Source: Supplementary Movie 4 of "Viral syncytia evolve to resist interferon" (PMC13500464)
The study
The authors infect cultured cells, human airway cultures and mice with viruses carrying different versions of the SARS-CoV-2 Spike protein, and test how Spike's furin cleavage site and its ability to fuse cells bear on infection with and without interferon.

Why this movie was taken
It is one of four live recordings comparing two Spike versions (wild type and R685S), each with and without interferon. Here Vero cells were treated with IFN-β (0.05 ng/ml) for 20 h, then infected at low dose (MOI 0.01) with replicating vesicular stomatitis virus whose own receptor gene is replaced by Spike with the R685S substitution in the furin cleavage site. IFN-β stayed in the medium. Green is eGFP encoded by the virus, so it reports infected cells; uninfected cells are not labelled. Single panel, 10× objective, one frame every 30 min; printed clock 0:30 to 24:00 h. Recording began 16 h (file description) or 18 h (methods) after infection. Scale bar 300 µm.

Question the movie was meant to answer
How do the number, size, shape and brightness of the infected cells or foci change over time under these conditions?

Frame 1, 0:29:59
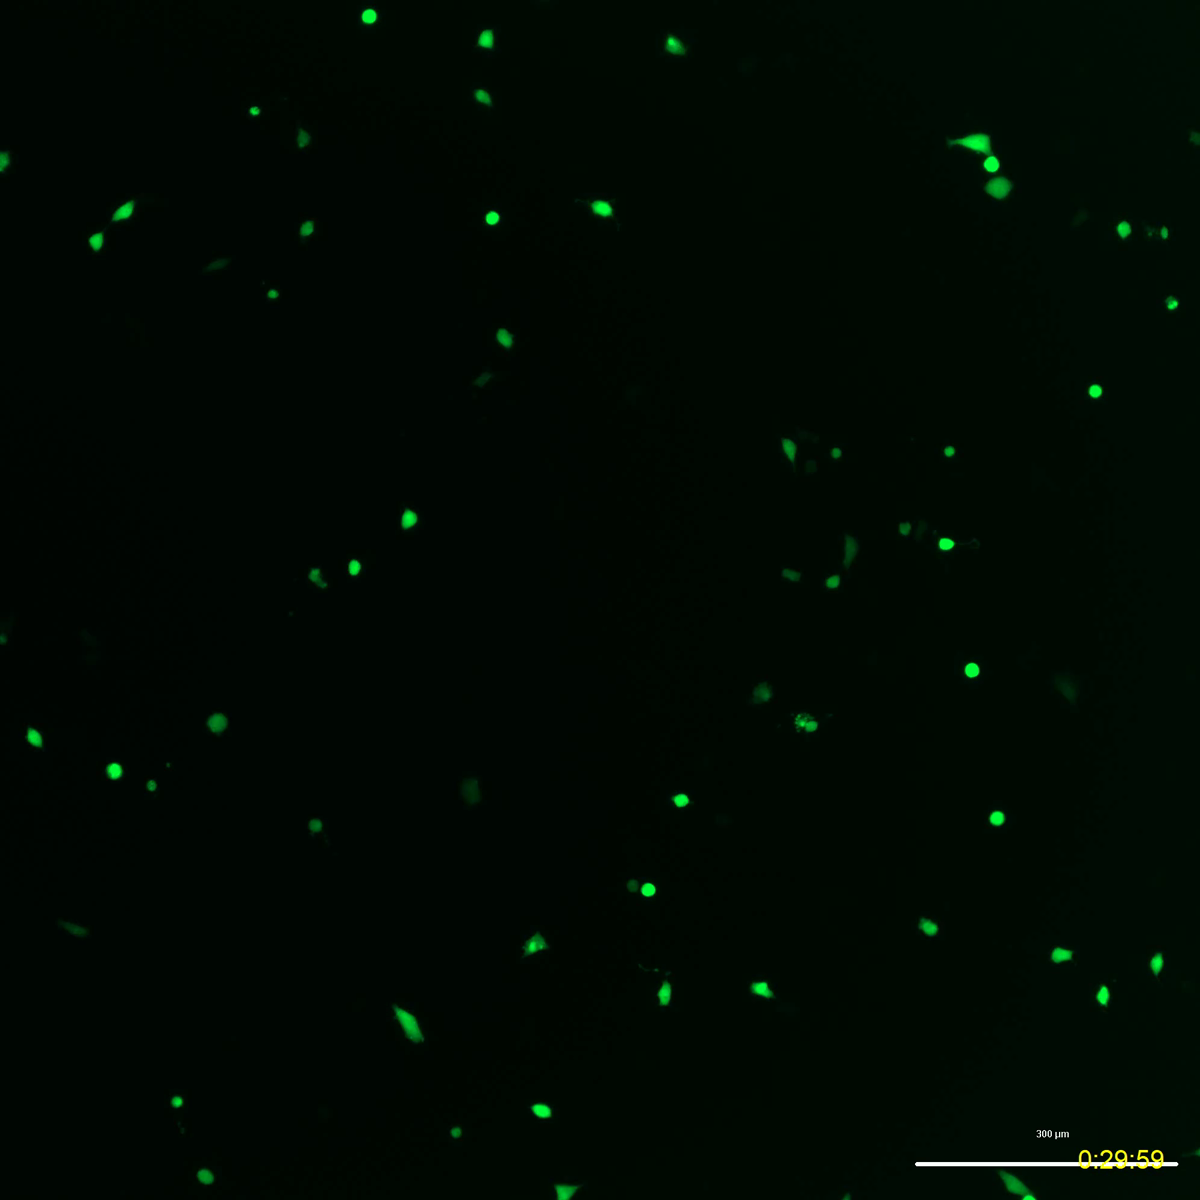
Vero cells carry ACE2, so they can be infected by this VSV, which enters through Spike. The virus then transcribes and copies its RNA genome in the cytoplasm, making eGFP along with its own proteins. Vero cells lack type I interferon genes but still have the receptor, so the added IFN-β supplies the antiviral state: JAK-STAT signalling switches on genes that block entry, viral RNA synthesis and protein synthesis. Spike that reaches the cell surface can also fuse an infected cell to its neighbours. R685S disrupts the furin site, so Spike should arrive mostly uncleaved and fuse cells poorly, leaving released virions as the main route of spread. The movie tests how far that route gets through protected cells.

At this point, infection is established but sparse. Roughly 60 eGFP-positive cells lie scattered, nearly all single-cell sized (about 15–50 µm), with no large fused bodies. Their eGFP ranges from faint to intense, so they probably differ in time since infection or in how well IFN-β restrains the virus. Some remain spread or spindle-shaped; others are bright and round, consistent with VSV's cytopathic effect, and a few look fragmented, probably dying. One loose group of separate cells, right of centre, may be early local spread. The unlabelled cells between them cannot be seen.

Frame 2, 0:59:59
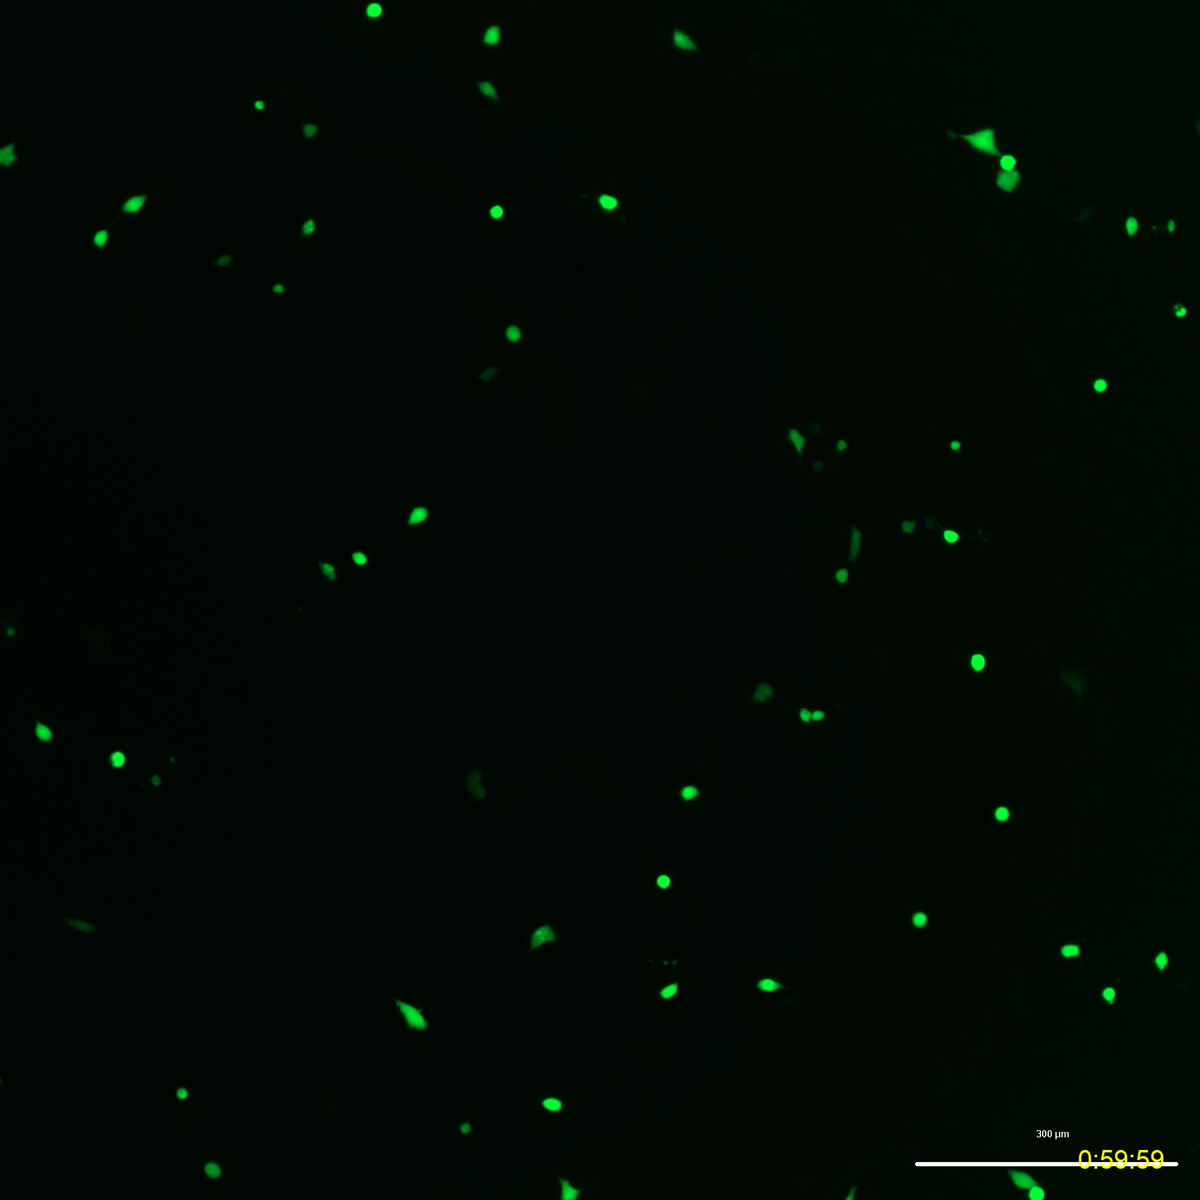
Over this half hour the infected population loses cells without visible replacement. At least three moderately eGFP-positive cells are gone: one from the loose group right of centre, and two separate cells in the lower left. A dim neighbour of a bright round cell near the lower centre has gone too. Such abrupt loss probably means that membranes ruptured and released soluble eGFP, or that dying cells detached; eGFP alone cannot separate these.

Other infected cells are rounding up. An irregular cell at lower right is now a compact sphere, while one at upper centre keeps its thin processes around a rounding body. VSV matrix protein alone causes rounding and detachment and partly inhibits host protein synthesis (PMC4474437), a likely cause here. The speckled cell below the loose group has condensed into two bodies, supporting the earlier reading of death.

I see no clear new eGFP-positive cells, so local spread from that group remains unproven. The touching trio at upper right keeps separate outlines, with no visible fusion.

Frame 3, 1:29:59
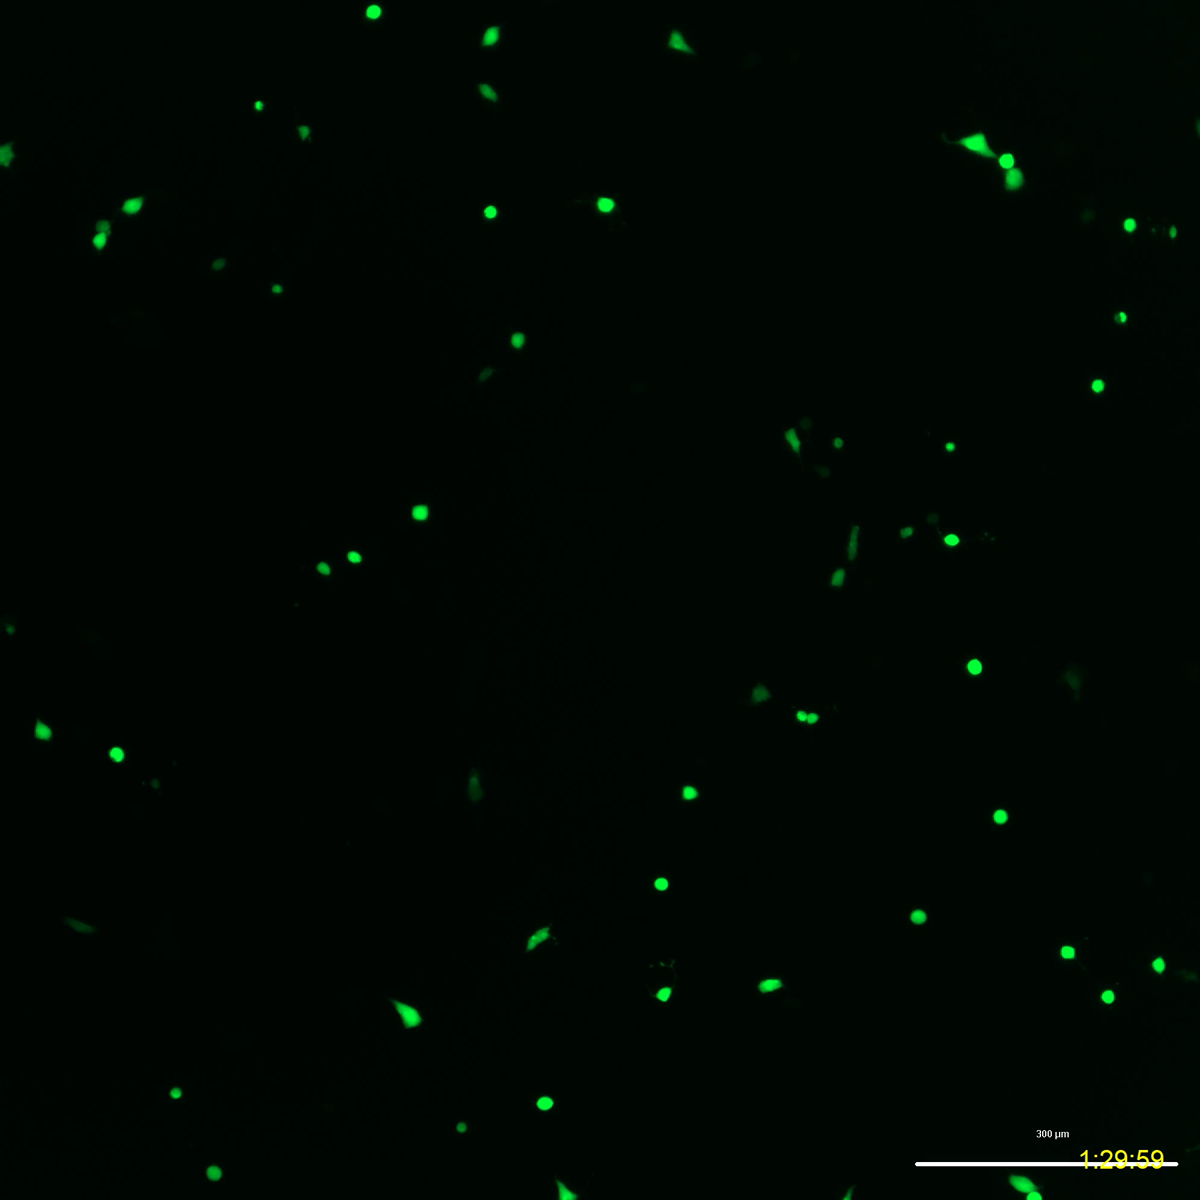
Infected cells continue to round up, and at least one now seems to have lost its grip on the dish. Near the right edge, the speckled, two-lobed cell lies about 70 µm from its earlier place while its neighbours barely moved. That is probably a dying, detached cell drifting, and it strengthens detachment as one explanation for the earlier abrupt losses.

Another cell at upper left has vanished, while a moderately eGFP-positive body has appeared against a bright cell farther left. It may be the same cell carried there, or a newly infected neighbour; its sudden full-strength signal favours drift. So I would not yet count it as spread.

Elsewhere, the oval cell near the upper right edge and the one left of centre become round, probably as viral damage weakens cytoskeleton and adhesion. The lowest cell of the trio also becomes smoother and brighter, so its eGFP may be accumulating or just concentrating as it contracts. The trio stays unfused, and the loose group gains no clear members.

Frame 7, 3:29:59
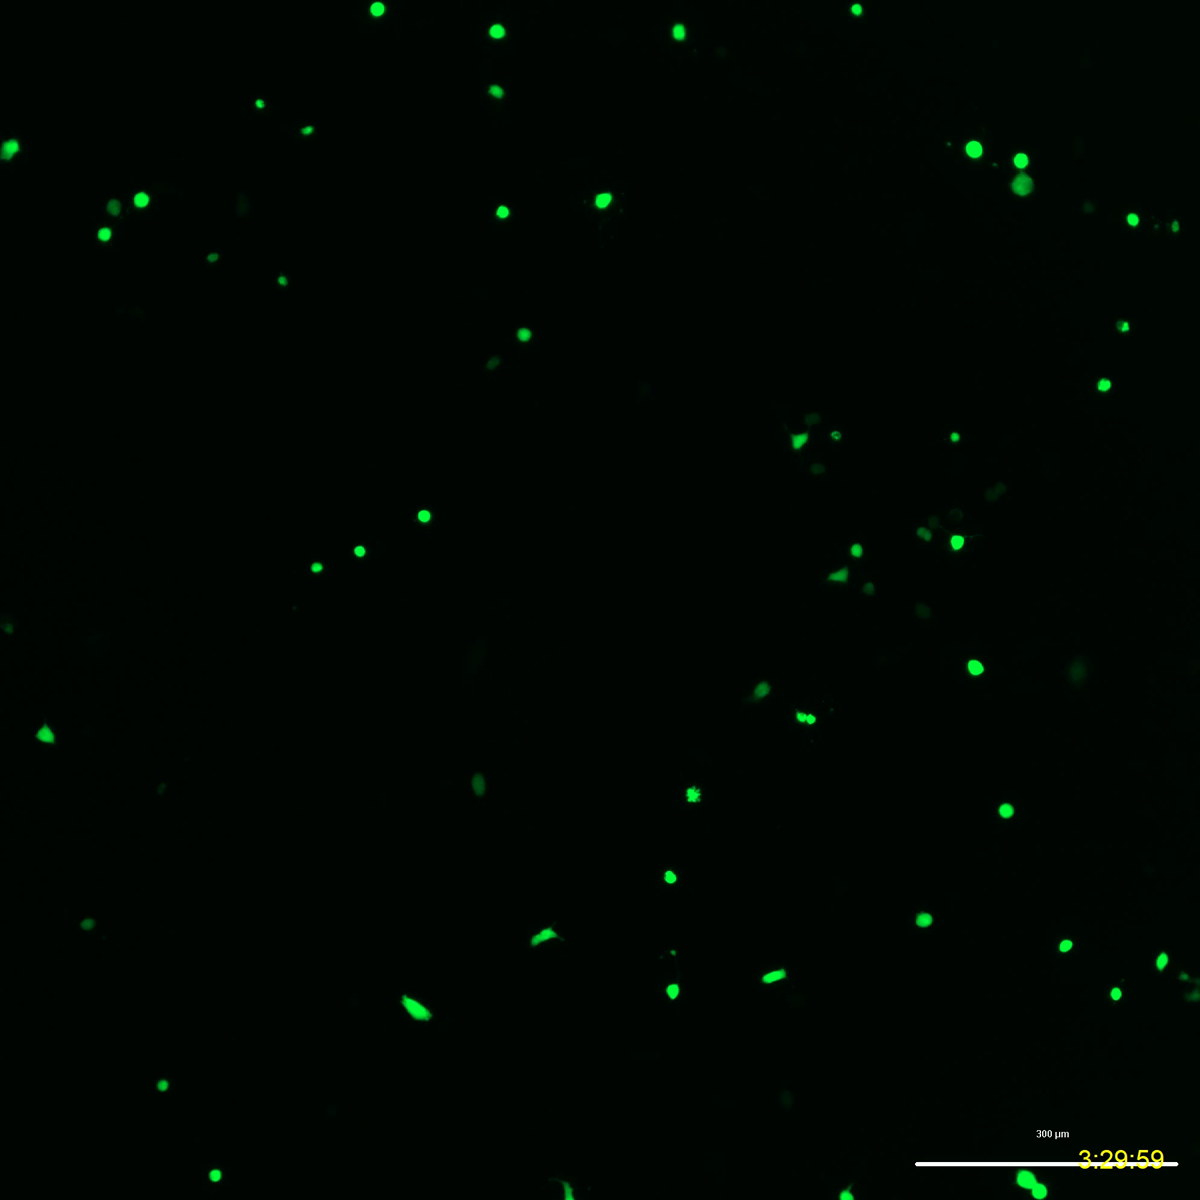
The virus is now probably spreading locally. In and around the loose group right of centre, several new eGFP-positive cells appear faint and separate: one beside the lower pair strengthens steadily, followed by others near the bright round cell. This gradual rise fits new viral gene expression rather than drifting debris, and the clustering favours virions released nearby, although delayed expression from the original inoculum remains possible. IFN-β therefore does not protect every neighbour, but the gain is only a few dim cells in two hours.

Older infected cells keep dying. A bright round cell at lower left jumped about 120 µm, stayed for a frame, then vanished, so even strongly eGFP-positive cells detach; another at lower centre was lost at the end. One lower-central cell has become knobbly, probably apoptotic blebbing.

The trio's spindle-shaped member stayed spread for most of the interval, then rounded within an hour and pulled away from its neighbour. Contact there has not led to fusion, consistent with poorly fusogenic R685S Spike.

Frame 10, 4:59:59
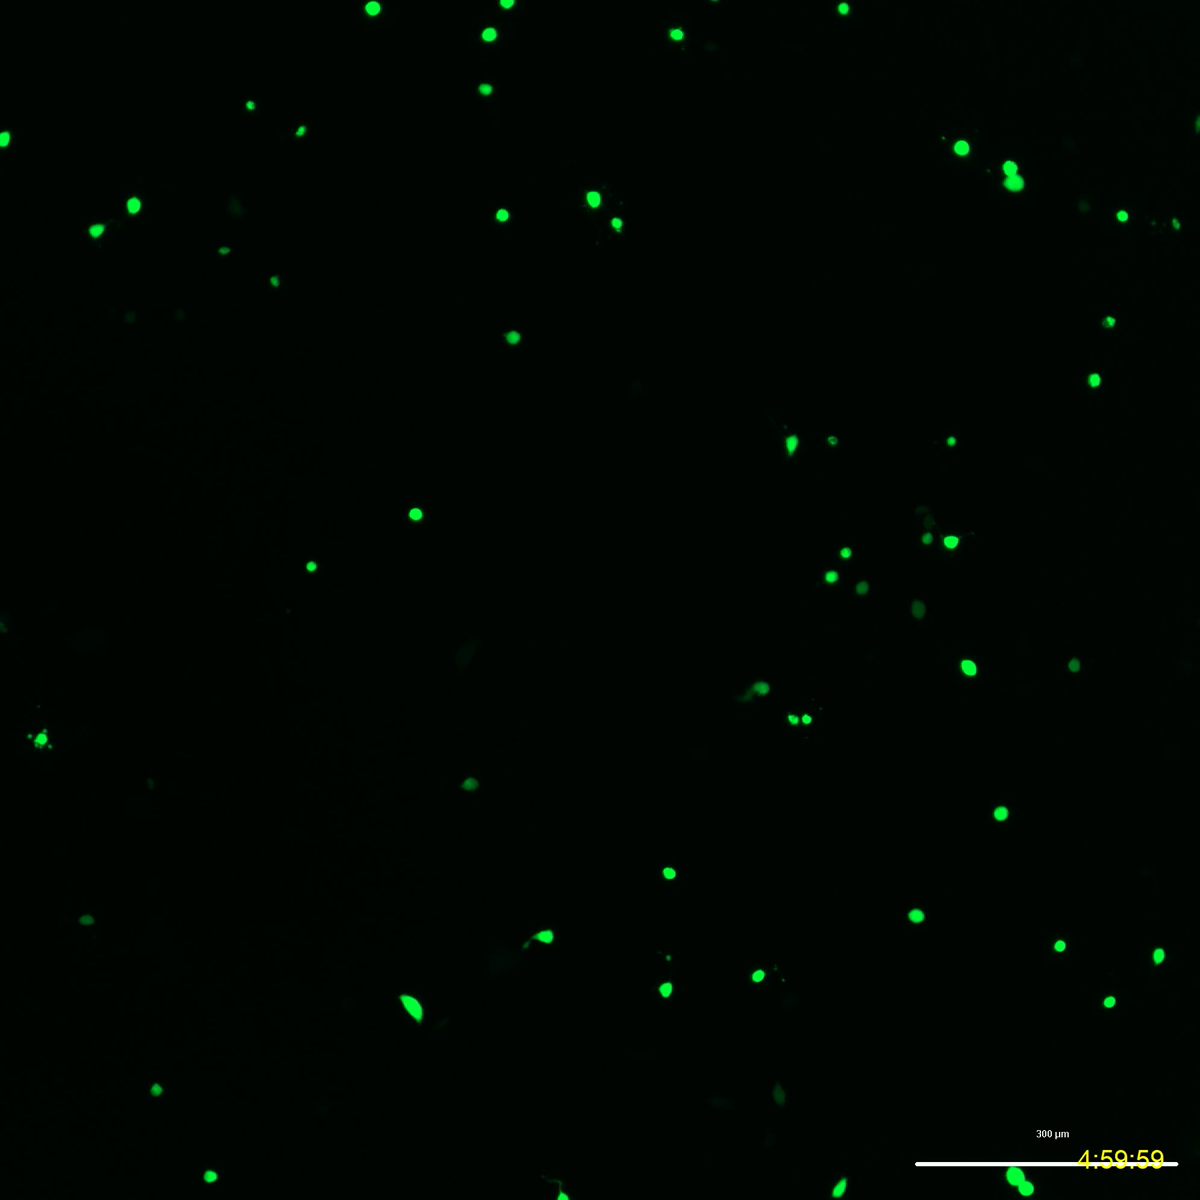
Local spread continues, but cell loss keeps pace with it. In and below the loose group right of centre, two faint cells gain eGFP steadily, and a diffuse one farther right brightens as it contracts, all consistent with rising viral gene expression. Other dim cells there vanish without ever brightening: a pair within half an hour, then two beside the angular cell in the last half hour. This weakens my count of dim cells as spread; some were perhaps already leaking eGFP, or died before the virus expressed much.

Older infected cells follow the cytopathic course. The rod-shaped and triangular cells round up, the rod leaving specks behind. The angular cell at far left shrinks into a core ringed by fragments, probably apoptotic, and the knobbly cell disappeared first. A bright body arriving abruptly beside an upper-central cell is probably a drifting detached cell.

The trio's lower two cells touch again as one brightens, yet keep distinct outlines, so fusion remains undetected.

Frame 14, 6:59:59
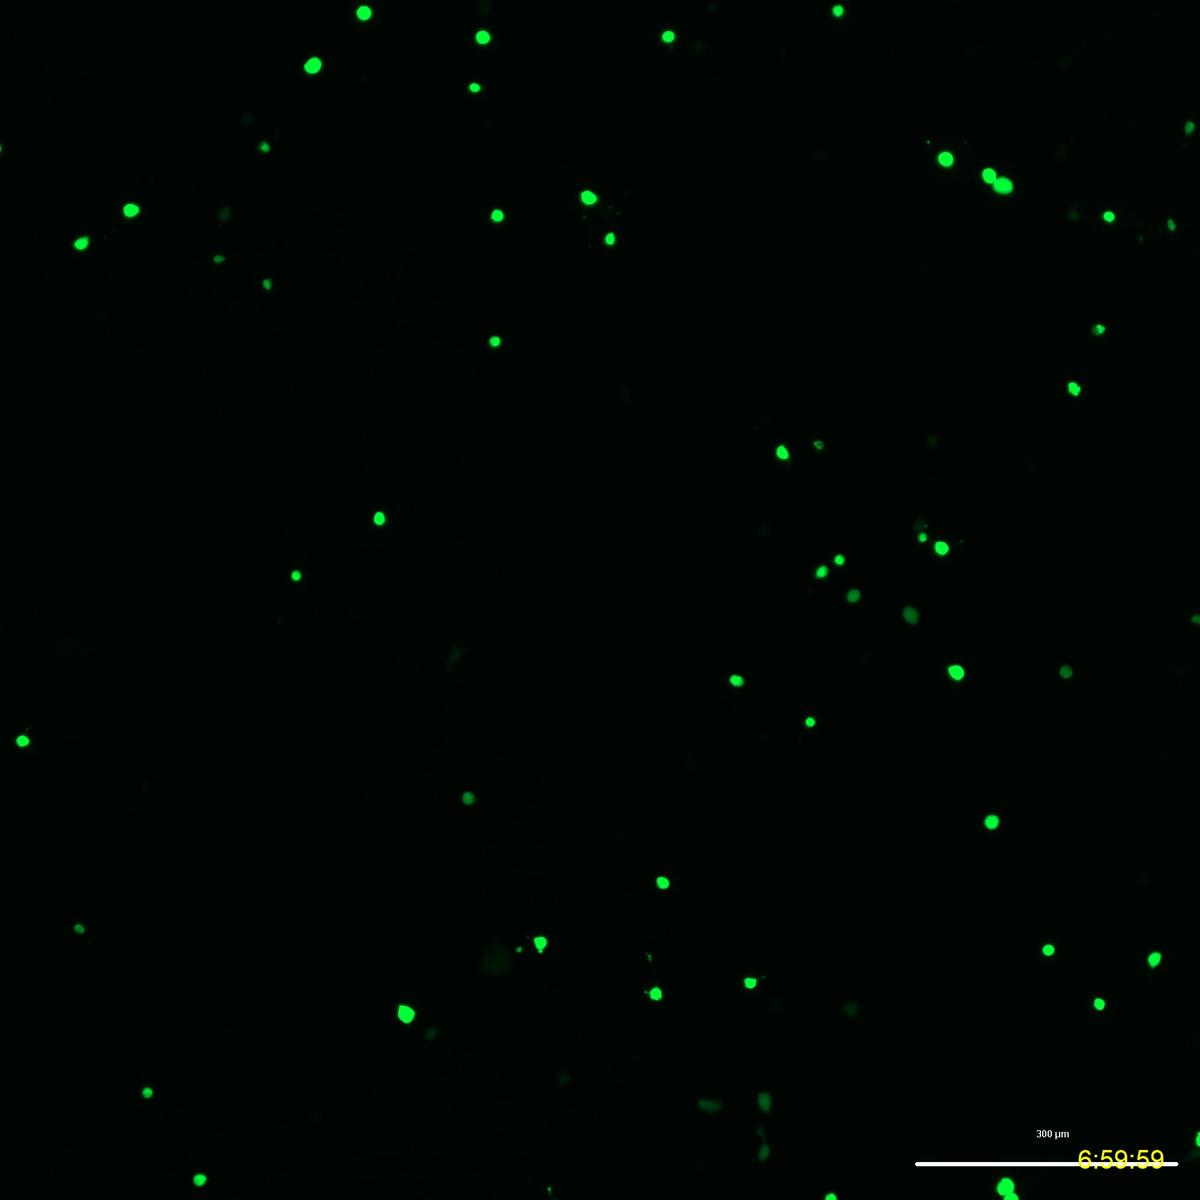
The foci still do not grow into plaques: new infections appear at about the rate infected cells die. A second cluster is now forming near the bottom centre, where three separate cells, barely detectable before, steadily gain eGFP. The nearest bright cells are roughly 100–130 µm away, so virions may have reached them through the medium, though late expression from the inoculum is possible. In the earlier group, the two dim lower cells still gain eGFP, but by only about 40–50% in two hours after much faster rises before.

A large, dim, spread cell also emerges beside the contracted rod-shaped cell at lower centre. Its eGFP rises over about 1.5 h and then levels off very low. That fits viral expression starting and stalling, perhaps under IFN-β, though a little eGFP passed from the rod cannot be excluded.

Cell loss shows two patterns. A small bright cell above the earlier group fades over about an hour to a faint remnant in place, as eGFP leaking through a failing membrane would. A bright lower-right cell instead vanishes within half an hour, and a large one arrives abruptly at upper left, probably detached and drifting.

The trio's touching pair still keeps two outlines, so there is no sign of fusion.

